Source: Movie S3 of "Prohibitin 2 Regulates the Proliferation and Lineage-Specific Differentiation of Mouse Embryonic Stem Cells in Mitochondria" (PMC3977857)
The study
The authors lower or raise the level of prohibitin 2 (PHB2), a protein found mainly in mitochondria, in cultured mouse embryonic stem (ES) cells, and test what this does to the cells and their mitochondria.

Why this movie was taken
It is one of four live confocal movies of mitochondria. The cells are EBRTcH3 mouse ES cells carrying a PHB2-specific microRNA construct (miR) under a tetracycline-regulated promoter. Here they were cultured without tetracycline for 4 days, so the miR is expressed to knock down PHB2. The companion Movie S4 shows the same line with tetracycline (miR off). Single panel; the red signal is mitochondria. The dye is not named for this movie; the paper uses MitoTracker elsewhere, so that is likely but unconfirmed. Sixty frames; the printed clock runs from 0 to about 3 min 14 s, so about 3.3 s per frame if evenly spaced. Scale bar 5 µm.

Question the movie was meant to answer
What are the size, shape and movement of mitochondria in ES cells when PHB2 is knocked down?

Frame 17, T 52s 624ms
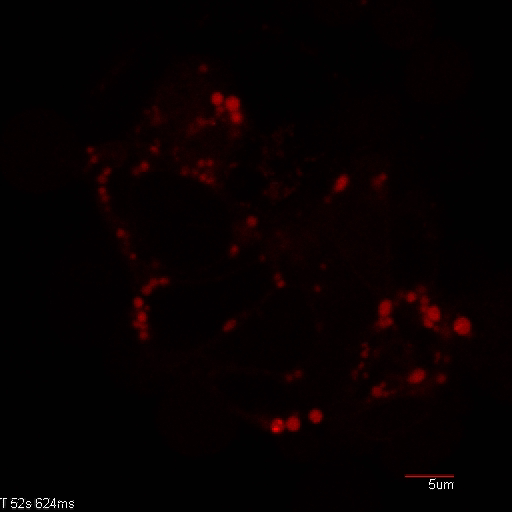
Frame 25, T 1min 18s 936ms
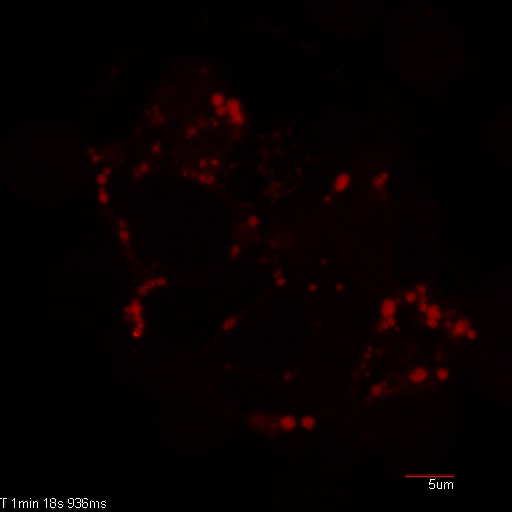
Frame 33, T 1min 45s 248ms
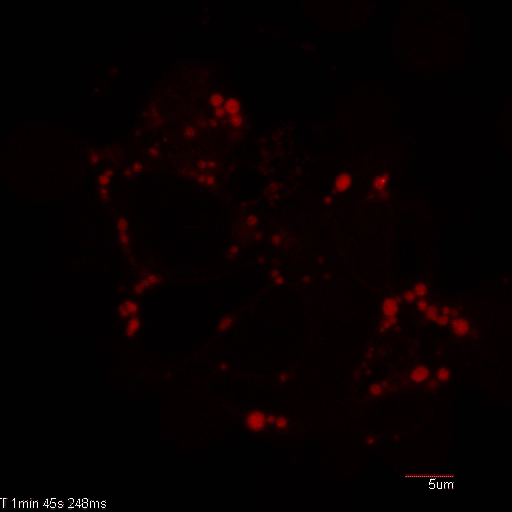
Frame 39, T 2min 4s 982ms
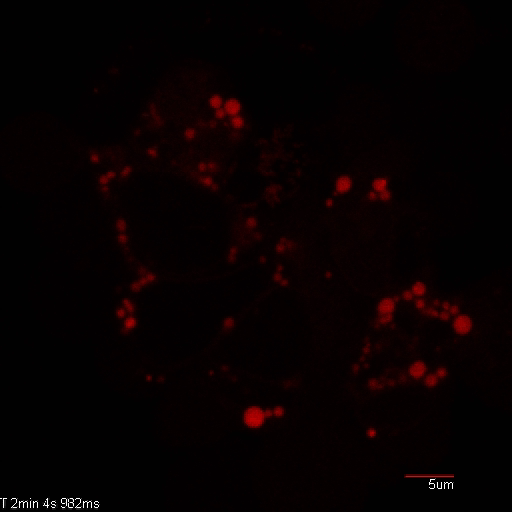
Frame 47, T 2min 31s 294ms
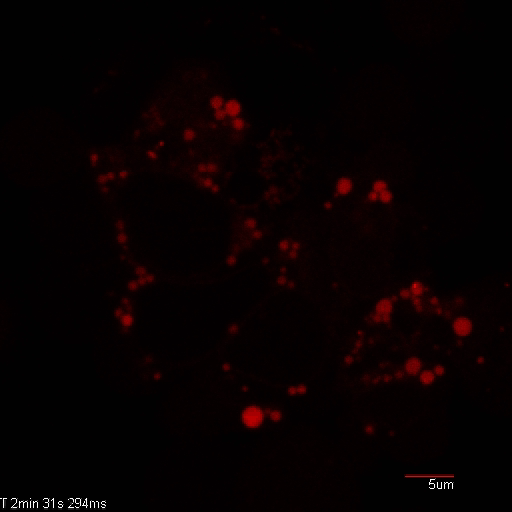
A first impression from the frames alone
Small bright spots appear on large mitochondrial bodies before those bodies shrink or turn into clusters. Seen: a point or two much brighter than the rest of the body appears on a large body and lasts several frames. The lower-edge body then shrinks and fades, the right-edge sphere looks clumpy, the right-hand body is followed by a trio, and the top body is followed by a cluster. My notes missed this repeated order. Inference: the spot could be a local matrix or cristae domain that concentrates dye, a transient local rise in membrane potential or ROS, or a smaller organelle (lysosome, autophagic vesicle, ER contact) docking on the body. It would then mark the start of collapse, division or local removal. The simple alternative is a small bright body passing over a larger one as both move through the section. The 2 µm lower-edge sphere also shows a faint spot (about frames 34 and 41) but stays smooth and round until it fades, so the order is not invariable. Four cases chosen by eye are few.

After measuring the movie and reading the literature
Mitochondrial bright spots do not clearly foretell collapse
In one film of stem cells low in prohibitin 2, small bright points do sit on some swollen mitochondria, but only 2 of 8 such mitochondria found by computer dropped out of view within ten frames of their first point, and most mitochondria without points (16 of 18) also dropped out before the end.

Two tests that would settle this cannot be run: there is no z-stack and no second marker. The other three movies contain few or no isolated large round bodies, so they are not controls. The remaining test, whether bodies with points fare worse, was run blind and does not support the claim.

When prohibitin 2 is knocked down, mitochondria in these stem cells swell into large spheres. Five large ones carry a point well above their own plateau. The lower-edge body holds one for about ten frames (251 against 145), the right-edge sphere for about four (223 against 119), the right-hand body from frame 32 (228 against 124), the top body at frames 46-50, and the lower sphere in two single frames. Persistence argues against noise or frozen compression, although codebook-like pixels make size and height unreliable.

What follows varies. Two of five fit the proposed order: the lower-edge body fades soon after its point, and the top body is followed by a cluster. Three do not: the right-edge sphere softens and then returns smooth, the right-hand body stays round until about frame 50 with companions fading in beside it, and the lower sphere stays full for 14 frames. Among 26 blindly tracked bodies, 2 of 8 with points ended within ten frames of the first one; overall 5 of 8 with and 16 of 18 without ended before the film did. Per body-frame, loss within ten frames was 37% with a point and 28% without (p = 0.38, frames not independent). A weak link is not excluded.

The likeliest reading is small bright structures overlapping or touching swollen mitochondria. It is directly suggested in one case: on the right-hand body a bead is visible twenty frames before the point forms at the overlap. Free points also occur. It is not shown for the lower-edge body, whose two points travel with it, and the right-hand point is sharper than the bead. A dye-concentrating domain inside the mitochondrion therefore remains possible.

The paper passages read report swelling and impaired movement, not points; Fig. 8A shows residual membranes and dark inclusions. The nearest known work is uneven dye in swollen A549 mitochondria and among cristae; lysosomal uptake of dye-positive inner membrane is a possible identity. What is left as new is small: such points in one knockdown film. A z-stack with TOM20 and LAMP1 markers would identify them.

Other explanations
1. Intrinsic domain of the swollen mitochondrion (remaining cristae, membrane whorl, dense inclusion), about 30%. For: point-like; two points move with body A; Fig. 8A shows residual membranes and dark inclusions after knockdown; dyes concentrate at cristae. Against: bead precedes the right-hand spot; free points exist; Opa1 loss lowers cristae heterogeneity.
2. Spot marks the start of collapse, division or removal, about 8%. For: 2 of 5 large bodies fit; 37% vs 28% per body-frame (p = 0.38). Against: 3 of 5 large bodies do not fit; 2 of 8 blind bodies end within 10 frames of the first point; 16 of 18 pointless bodies also end.
3. Compression or display artefact creating the spots, about 7%. For: codebook-like pixels; single-frame spots on the lower sphere. Against: smooth rise and fall at one place over up to 10 frames. It may still exaggerate sharpness.
4. Local potential or ROS flash, or photodamage: untestable with one unnamed dye; not given a separate probability.

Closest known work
Nearest: PMC7993880 (passages opened): A549 swollen 'mito-bulbs', diameters stable over more than 4 h, some variability of TMRM intensity across sections. Same: uneven dye in swollen round mitochondria. Differs: no PHB2 loss, no points lasting seconds.
PMC6856616 (passages opened): cristae within one mitochondrion carry different potential and dye. Differs: Airyscan/STED scale; Opa1 loss lowers it.
PMC7616637 (passages opened): MitoTracker-positive inner-membrane vesicles about 0.5 µm, taken up by nearby lysosomes; a possible identity for a touching point. Differs: no PHB2; needs TOM20/LAMP1.
PMC3493444 (passages opened): Phb2 loss in neurons gives fragmented, sometimes swollen mitochondria lacking lamellar cristae. No live spots.
PMC8429648 (abstract only): lysosomes at division sites.
Left as new: only that compact points lasting seconds sit on swollen bodies in one PHB2-knockdown film. Eight searches, titles and abstracts only, found no report of points preceding collapse.

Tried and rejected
A first lenient point detector flagged 1320 on-body points, mostly centres of small bodies; discarded. A body-level ratio failed as a control measure in crowded movies. A ring-based detector recovered all 5 known spotted bodies plus free points and was used for the blind outcome test. That test gave 37% vs 28% (p = 0.38), a small trend towards the reader's claim, reported and not explained away; most spot frames come from body A. The earlier wording that spots 'predict nothing' was too strong and is withdrawn. A frame-wide intensity jump was not found: mean falls smoothly from 7.8 to 6.6.

